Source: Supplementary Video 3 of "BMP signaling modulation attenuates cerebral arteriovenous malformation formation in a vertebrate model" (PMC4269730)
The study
The author injects one-cell Tg(flk1:EGFP) zebrafish embryos with a splice-blocking morpholino against alk1, a TGF-beta family type I receptor gene, to model arteriovenous malformations. From 24 h after fertilization, embryos are kept in losartan (20 or 100 µmol/L) or in DMSO as control, and vessels, body shape and circulation are compared with uninjected embryos.

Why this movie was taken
It is one of four videos used to look at blood flow directly by light microscopy. The caption does not give the group. Video 1 is cited for uninjected fish and Videos 2–4 for the morphant groups (control, 20 and 100 µmol/L losartan), so by order this may be an alk1 morphant in 20 µmol/L losartan, but this is unsure. One whole animal is seen from the side, head at left, tail at right, in a single panel. No fluorescent reporter is being read out; contrast is from transmitted or scattered light. Exact age, frame interval and scale are not given; there is no clock or scale bar.

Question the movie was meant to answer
Is blood flow visible in the body and tail of this animal, and if so, where?

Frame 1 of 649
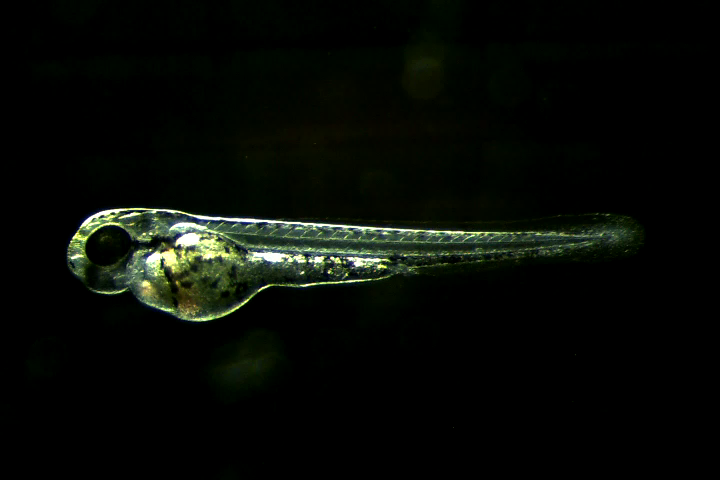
This is a whole zebrafish larva, probably about two to three days old: its eye is pigmented, melanophores dot the yolk, and a large yolk ball with its extension still feeds it. The heart lies under the throat, between the head and the front of the yolk. Normally it pumps blood through the aortic arches to the head and, by the dorsal aorta below the notochord, to the tail. Blood returns through the cardinal veins, and the common cardinal veins carry it across the yolk to the heart.

Alk1 is an endothelial receptor that helps arteries limit their calibre under flow. In other work, embryos lacking it develop enlarged cranial arteries and direct artery-to-vein shunts, so blood short-circuits through the head and the trunk is starved. Flow along the body and tail therefore tests how well blood is distributed; if this is a losartan-treated morphant, it also bears on whether blocking angiotensin type 1 receptors helps.

At this moment the body axis is straight, with regular chevron-shaped muscle segments and no gross trunk swelling. Warm-tinted patches at the front of the yolk, near the heart, may be haemoglobin in pooled or returning blood, though yolk and pigment could contribute. A single still cannot show heartbeat or flow, so circulation remains undetermined.

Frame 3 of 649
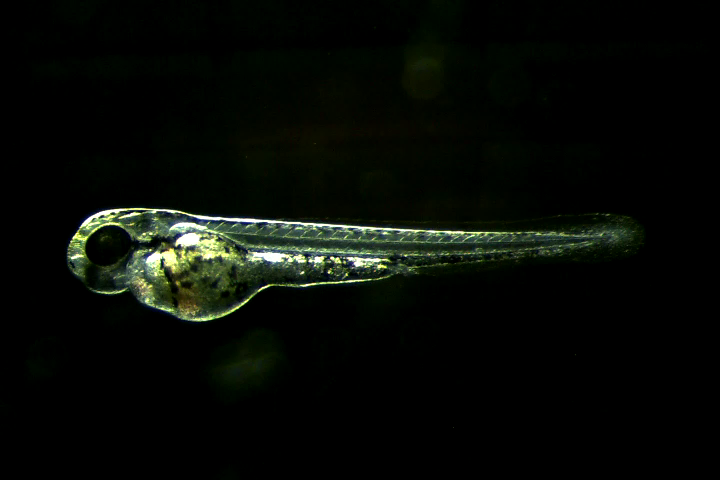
The heart is most likely beating. Within two frames, the warm-tinted patch in the heart region, just ahead of the yolk, goes from a compact spot to a longer, more diffuse band lying further toward the head and along the front of the chest, while the neighbouring yolk, melanophores and muscle segments stay in place. A local change with the body still fits red cells being moved on through the heart, rather than the larva twitching. It also strengthens the reading that this patch is haemoglobin-rich blood. Two frames cannot establish a beat or name a chamber.

The second warm area, low on the front of the yolk, is grainy in both frames. It could be blood in the common cardinal vein's path, or simply yolk and pigment.

A beating heart does not prove delivery, but the tail gives a first hint. Small bright specks just under the notochord, where the dorsal aorta runs, are displaced very slightly toward the tail tip, and those in the vein beneath it slightly toward the head. So small a shift over two frames needs confirmation, and the trunk aorta shows nothing clear yet.

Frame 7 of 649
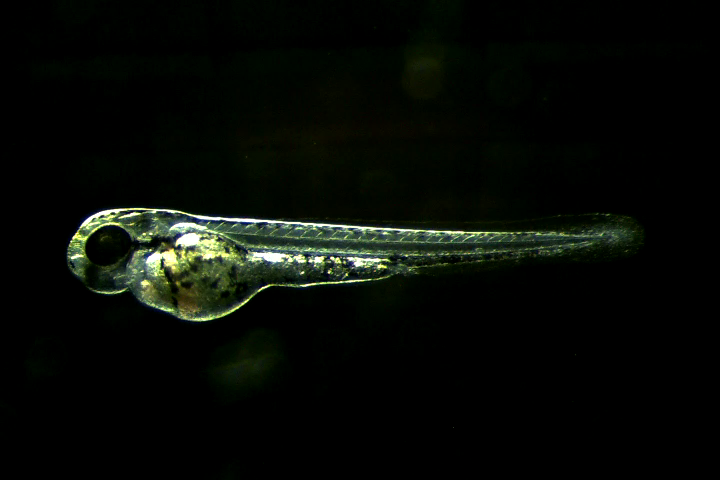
The heart has emptied the chest chamber and is beginning to refill it, so this is about half a beat rather than a full one. The warm band of frame 3 has largely faded by frame 5, and by frame 7 a small bright patch with a faint warm tint has appeared nearer the yolk. A one-off twitch would not be expected to clear and refill one spot while eye, melanophores and muscle segments hold still. This is probably blood entering the upstream chamber after the previous load was ejected, though no chamber wall is resolved.

The warm area low on the yolk stays put but loses its grain, turning smooth in frames 5 and 7 just as refilling starts. Red cells blurred by fast movement toward the heart would do this, which favours blood in the venous return over fixed pigment, though a single change could still be flicker.

In the tail, specks under the notochord keep edging tailward and those in the caudal vein headward. The trunk aorta now shows a slight tailward shift too. Opposite directions in the two vessels argue for slow blood flow rather than movement of the body.

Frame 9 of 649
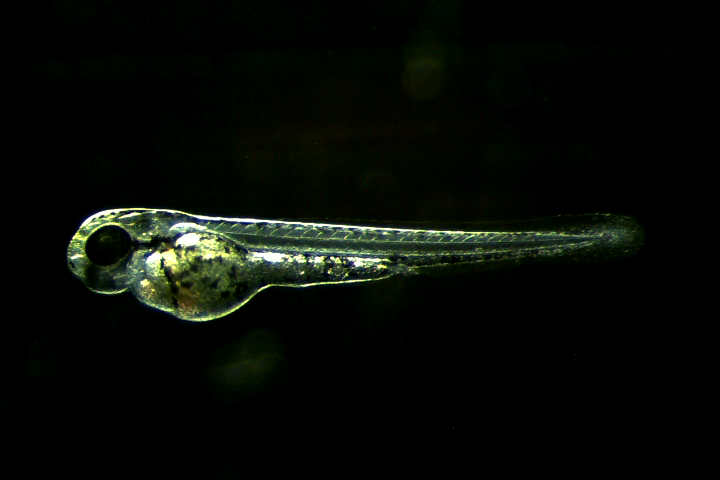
The heart is refilling with red cells for the next beat. In frame 7 the area behind and below the small bright patch is only faintly tinted. By frame 9 it holds a warmer, speckled wedge reaching back toward the front of the yolk. This is not the band seen in frame 3: that one lay further toward the head, in a later phase of the beat. Blood now sits on the yolk side, where venous return arrives, so the filling chamber is probably the atrium, while the earlier band was probably blood already moved on toward the ventricle.

The bright patch stays in place and sharpens as the wedge appears beside it. It may include light scattered by the heart wall, so the warm wedge is the better sign of blood.

The warm area low on the yolk regains some grain, as if its blood were slowing once the chamber begins to fill. In the tail aorta, specks again shift slightly tailward. In the caudal vein beneath it movement is too small to make out in this short step. The tail therefore seems to receive some red cells, though slowly.

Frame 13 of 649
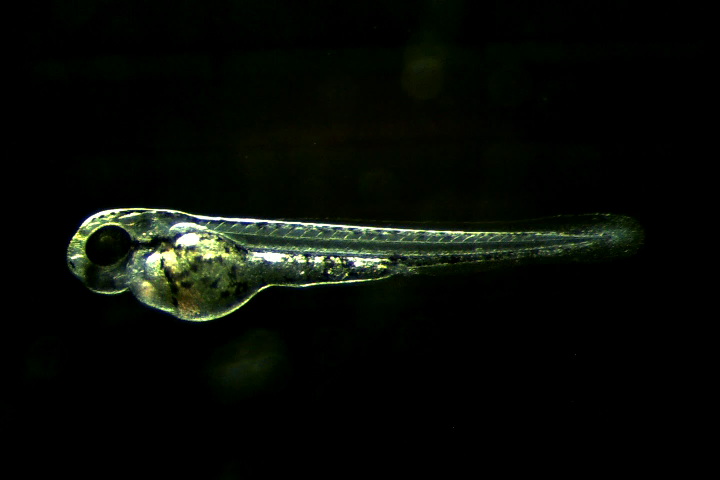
The heart now completes its first full beat: the chest at frame 13 looks as it did at frame 1, twelve frames earlier. The warm, speckled wedge on the yolk side is still there at frame 11. By frame 13 it has largely cleared, and the patch ahead of it has become a smooth, warm spot.

This reciprocal change is what I would expect if one chamber contracts and passes its red cells to the next. The emptying chamber, nearer the venous return over the yolk, is probably the atrium and the filling one the ventricle, but no valve or chamber wall is resolved. The smoothness may come from red cells blurred as they move quickly.

The low yolk area has regained its grain, completing the same cycle as the heart. This fits venous blood that pauses while the atrium contracts.

Over this whole beat, specks in the aorta under the notochord have advanced toward the tail by only about a quarter of a muscle segment, and those in the caudal vein have moved a shorter way toward the head. Red cells do reach the tail and return, but they crawl.

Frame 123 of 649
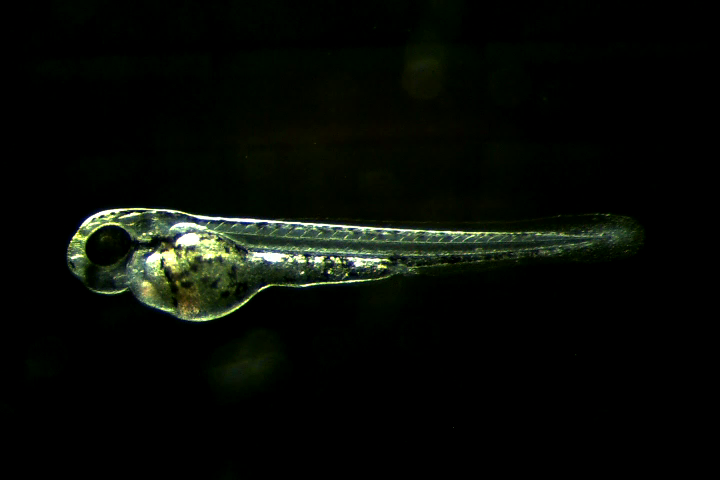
The heart keeps a steady rhythm over some nine more beats, and its output goes further than the chest. Bright specks, probably single red cells or small clumps, slide along the aorta just below the notochord, all toward the tail. In the caudal vein beneath it others slide back toward the head, while muscle between and above stays still. Blood therefore reaches the tail and returns, but slowly: a cell in the aorta advances roughly a fifth to a third of a muscle segment per beat, and one in the vein about a tenth. The cells are also widely spaced, so few are arriving.

In the chest, the warm patch is a speckled band at frame 113, fades by frame 115, and begins to re-form by frame 117. It is strongly speckled at frame 121 and compact at frame 123, close to its state in frame 13.

The low yolk area keeps its extent and tint but turns grainy and smooth once per beat, in step with the heart, which is best explained by moving venous blood rather than pigment. The chest and trunk outlines hold, so no swelling develops here.

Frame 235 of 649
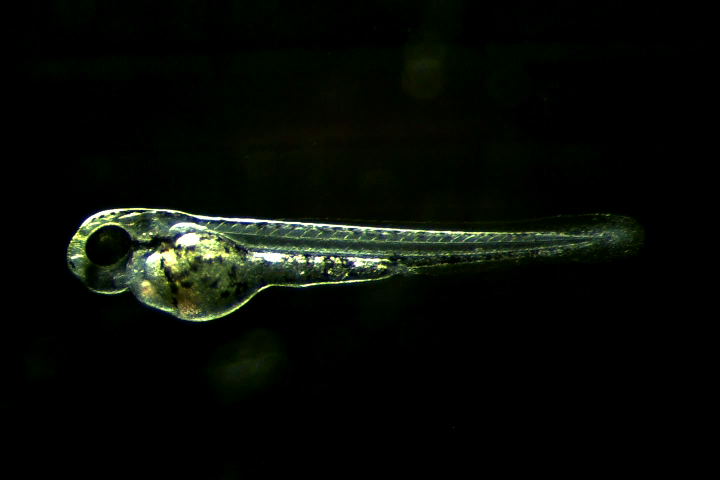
The heart is still pumping, and each beat nudges red cells one step along the aorta. In the trunk, cells under the notochord advance in jerks, moving just after the chest chamber empties and nearly stopping before the next beat, so their path is a staircase at the heart's rhythm. The net gain is about a quarter of a muscle segment per beat. In the caudal vein, cells return toward the head more slowly but without this jerking, as expected once small vessels have smoothed the pulse.

In the latest cycle, the blood-tinted chest patch is a broad band at frame 223 and a paler, speckled one by frame 227. It re-forms from frame 229 and is compact and warm from frame 233 to 235, nearly matching frame 123. The span of roughly a dozen frames shows no slowing.

Blood returning to the heart thus includes some that has come from the tail. The flow there is so slow, however, that most of the steady refilling probably comes by shorter routes, such as the head. The low yolk area still pulses in texture, and the body outline is unchanged.

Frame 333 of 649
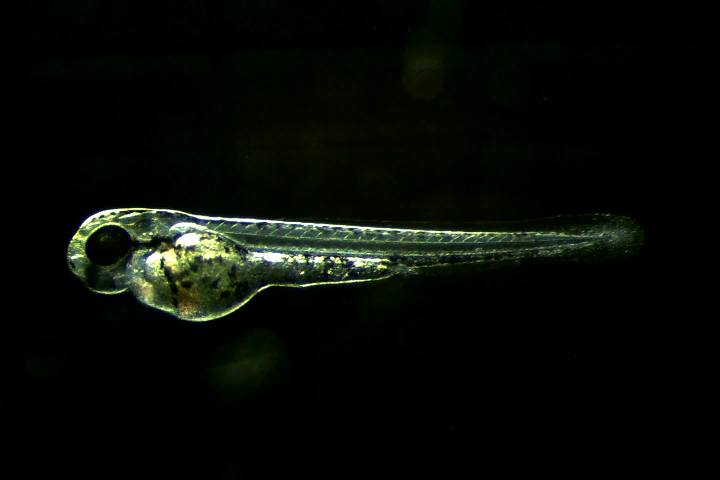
The heart keeps a steady rhythm, and the slow circulation through the body continues. Red cells in the trunk aorta still step tailward by about a fifth to a quarter of a muscle segment per beat, a little less in the tail toward the end of this stretch. In the caudal vein they drift headward about half as far. The same cells can be followed for many beats, so this is continuing flow through open vessels, not a brief surge.

In the latest beat, the blood-tinted chest patch is a broad warm band at frame 321, speckled at 323, and largely cleared by frame 327, when a small bright spot marks the start of refilling. It fills through frames 329 to 331 and is broad again by frame 333. That is again roughly a dozen frames per cycle, so the broader patch now than at frame 235 is a difference in beat phase, not an enlarging heart.

Regular timing probably reflects intact pacemaking and conduction. It does not ensure strong delivery, since the aorta carries so little blood so slowly. The low yolk area and the chest and trunk outlines are unchanged apart from the beat-by-beat change in grain.

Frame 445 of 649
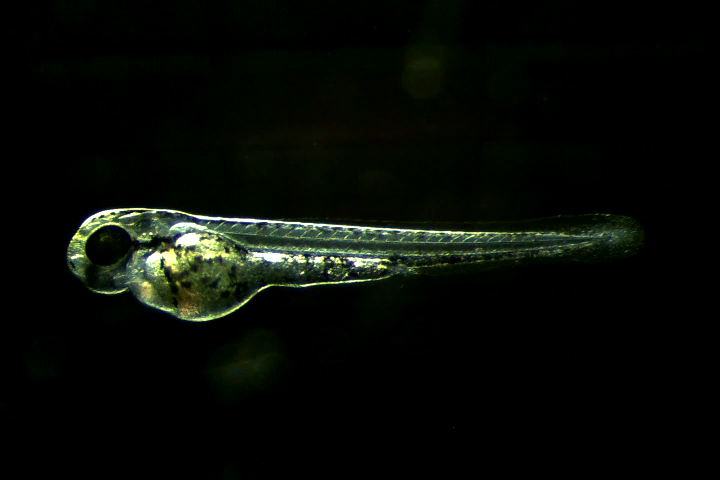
The heart is still cycling red cells at an unchanged pace, and the body circulation keeps creeping. Cells in the aorta continue tailward by about a quarter of a muscle segment per beat, and cells in the caudal vein headward by about a tenth. Both directions persist through this whole stretch.

In this beat the compact, blood-tinted chest patch at frame 433 loosens into a diffuse band by 435 and is nearly gone by 437. It returns by 439, becomes a bright, grainy wedge at 441 to 443, and is smooth again at 445. That is about twelve frames per beat. Too few separate moments fall in each beat to compare the speeds of emptying and filling.

The grain probably comes from crowded red cells scattering light while they move slowly, and the smoother look from cells blurring as they speed up, though a changing angle of the chamber wall could contribute. The low yolk area follows the same rule, smooth as the chest begins to refill and grainy as it nears full, which fits venous blood drawn into the heart in pulses. The chest outline shows no swelling, so there is no sign of fluid building up around the heart.

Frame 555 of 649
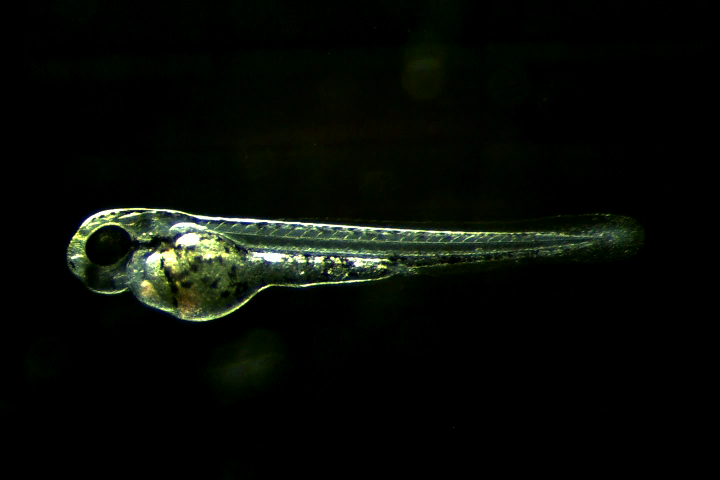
The heart still completes its filling and emptying in about twelve frames, so its pacing and red-cell supply look stable since frame 445. The compact, blood-tinted patch at frame 543 loosens into a band by 545 and is a faint speckle by 547. A small spot returns by 549, grows through 553, and is compact and warm again at 555.

Red cells go on moving tailward in the aorta and headward in the caudal vein. The aortic pace varies, from roughly a sixth of a muscle segment per beat early in this stretch to about a third later, although the heartbeat does not change. Local resistance, the crowding of cells or stroke volume could cause this; the rhythm alone does not set the flow. A new group of closely spaced cells enters the tail aorta during this stretch, so supply from the heart is intermittent rather than exhausted.

Low on the yolk, the warm area switches between smooth and grainy within the beat but neither spreads nor clears, as expected of a vein emptying in pulses into the heart. The chest shows no new swelling, giving no visible sign of heart failure over this short recording.

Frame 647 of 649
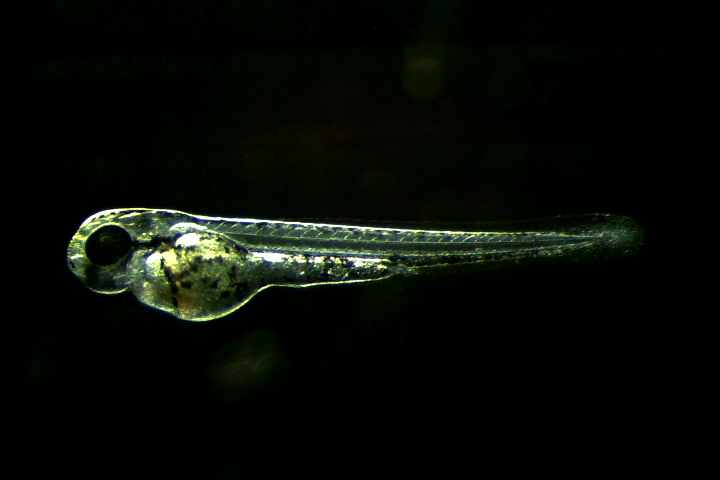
The heart is emptying as the recording ends, while blood in the body slows. The chest chamber refills from frame 637 through 641 and is compact and smooth at 643. It then spreads into a speckled band at 645 and is almost gone at 647. The pale phase reflects where the beat is, not blood loss. The whole recording holds about 52 beats at a steady 12 frames each.

In this last stretch red cells still move tailward in the aorta and headward in the caudal vein, but only about half as far per beat as before, roughly a tenth of a muscle segment in the aorta. Since the rhythm is unchanged, smaller strokes or more resistance downstream are likelier than a slowing heart.

For the question asked, moving blood is visible at the heart, in the pulsing venous area low on the yolk, along the aorta of trunk and tail, and in the caudal vein. The body flow is sparse and slow. In alk1 mutants a large head shunt diverts blood from the trunk (PMC11632009), which would fit, but so would a weak pump. This movie alone neither identifies a shunt nor shows a losartan effect.

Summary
The larva's heart pumps red cells rhythmically from first frame to last, and a thin, slow stream of them circulates through the trunk and tail. The chest goes through the same sequence about every twelve frames, for about 52 beats without a pause. Blood first fills an area on the yolk side, probably the atrium. It shifts headward, probably into the ventricle, and is then ejected, leaving pale tissue. The warm area low on the yolk turns from grainy to smooth once per beat, in step with refilling, so it is best read as venous blood drawn into the heart in pulses. Just below the notochord, red cells in the aorta step toward the tail by about a quarter of a muscle segment per beat. In the caudal vein beneath, they drift headward at roughly half that pace or less. Both persist throughout but slow by about half over the last 90 frames, although the heartbeat does not change. No swelling develops around the heart.

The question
Yes, blood flow is visible in body and tail, but it is weak. It can be followed in four places: the heart, the venous area low on the yolk, the aorta through trunk and tail, and the caudal vein. The opposite directions in aorta and vein, with still muscle beside them, rule out movement of the body. The cells are widely spaced and slow. In another whole-larva recording of the same study (Video 4), aortic cells advance roughly ten times farther per beat. The kymograph supplied with the movie crosses only the head and chest, so it does not show this. Sparse flow fits blood diverted from the trunk by a head shunt, as reported in alk1 mutants (PMC11632009), but also a small stroke volume or high resistance. No head shunt is resolved here, and with the treatment group uncertain, nothing follows about losartan.

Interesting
First, aortic cells in the trunk move in jerks just after ejection and nearly stop between beats, whereas cells in the caudal vein drift steadily. Small vessels and elastic walls probably smooth the pulse. I am confident of the difference, less of its cause. High-speed imaging of gata1:dsRed red cells along the whole loop would show where the pulse is lost.

Second, body flow drops by about half near the end while the rhythm holds. Smaller strokes, clumping of cells or a shift of blood toward the head could each do this. My confidence in the drop is fair, in any cause low. Measuring stroke volume and aortic speed together, with cranial flow in the same larva, would separate them.

Third, the heart refills fully each beat although little blood comes back from the tail. Most of the return probably takes a shorter route, perhaps through the head, while diffusion helps supply the trunk; zebrafish embryos can survive several days without circulation (PMC7554775). This is speculative. Tracking labelled red cells in cranial vessels alongside flk1:EGFP would test for a shunt.

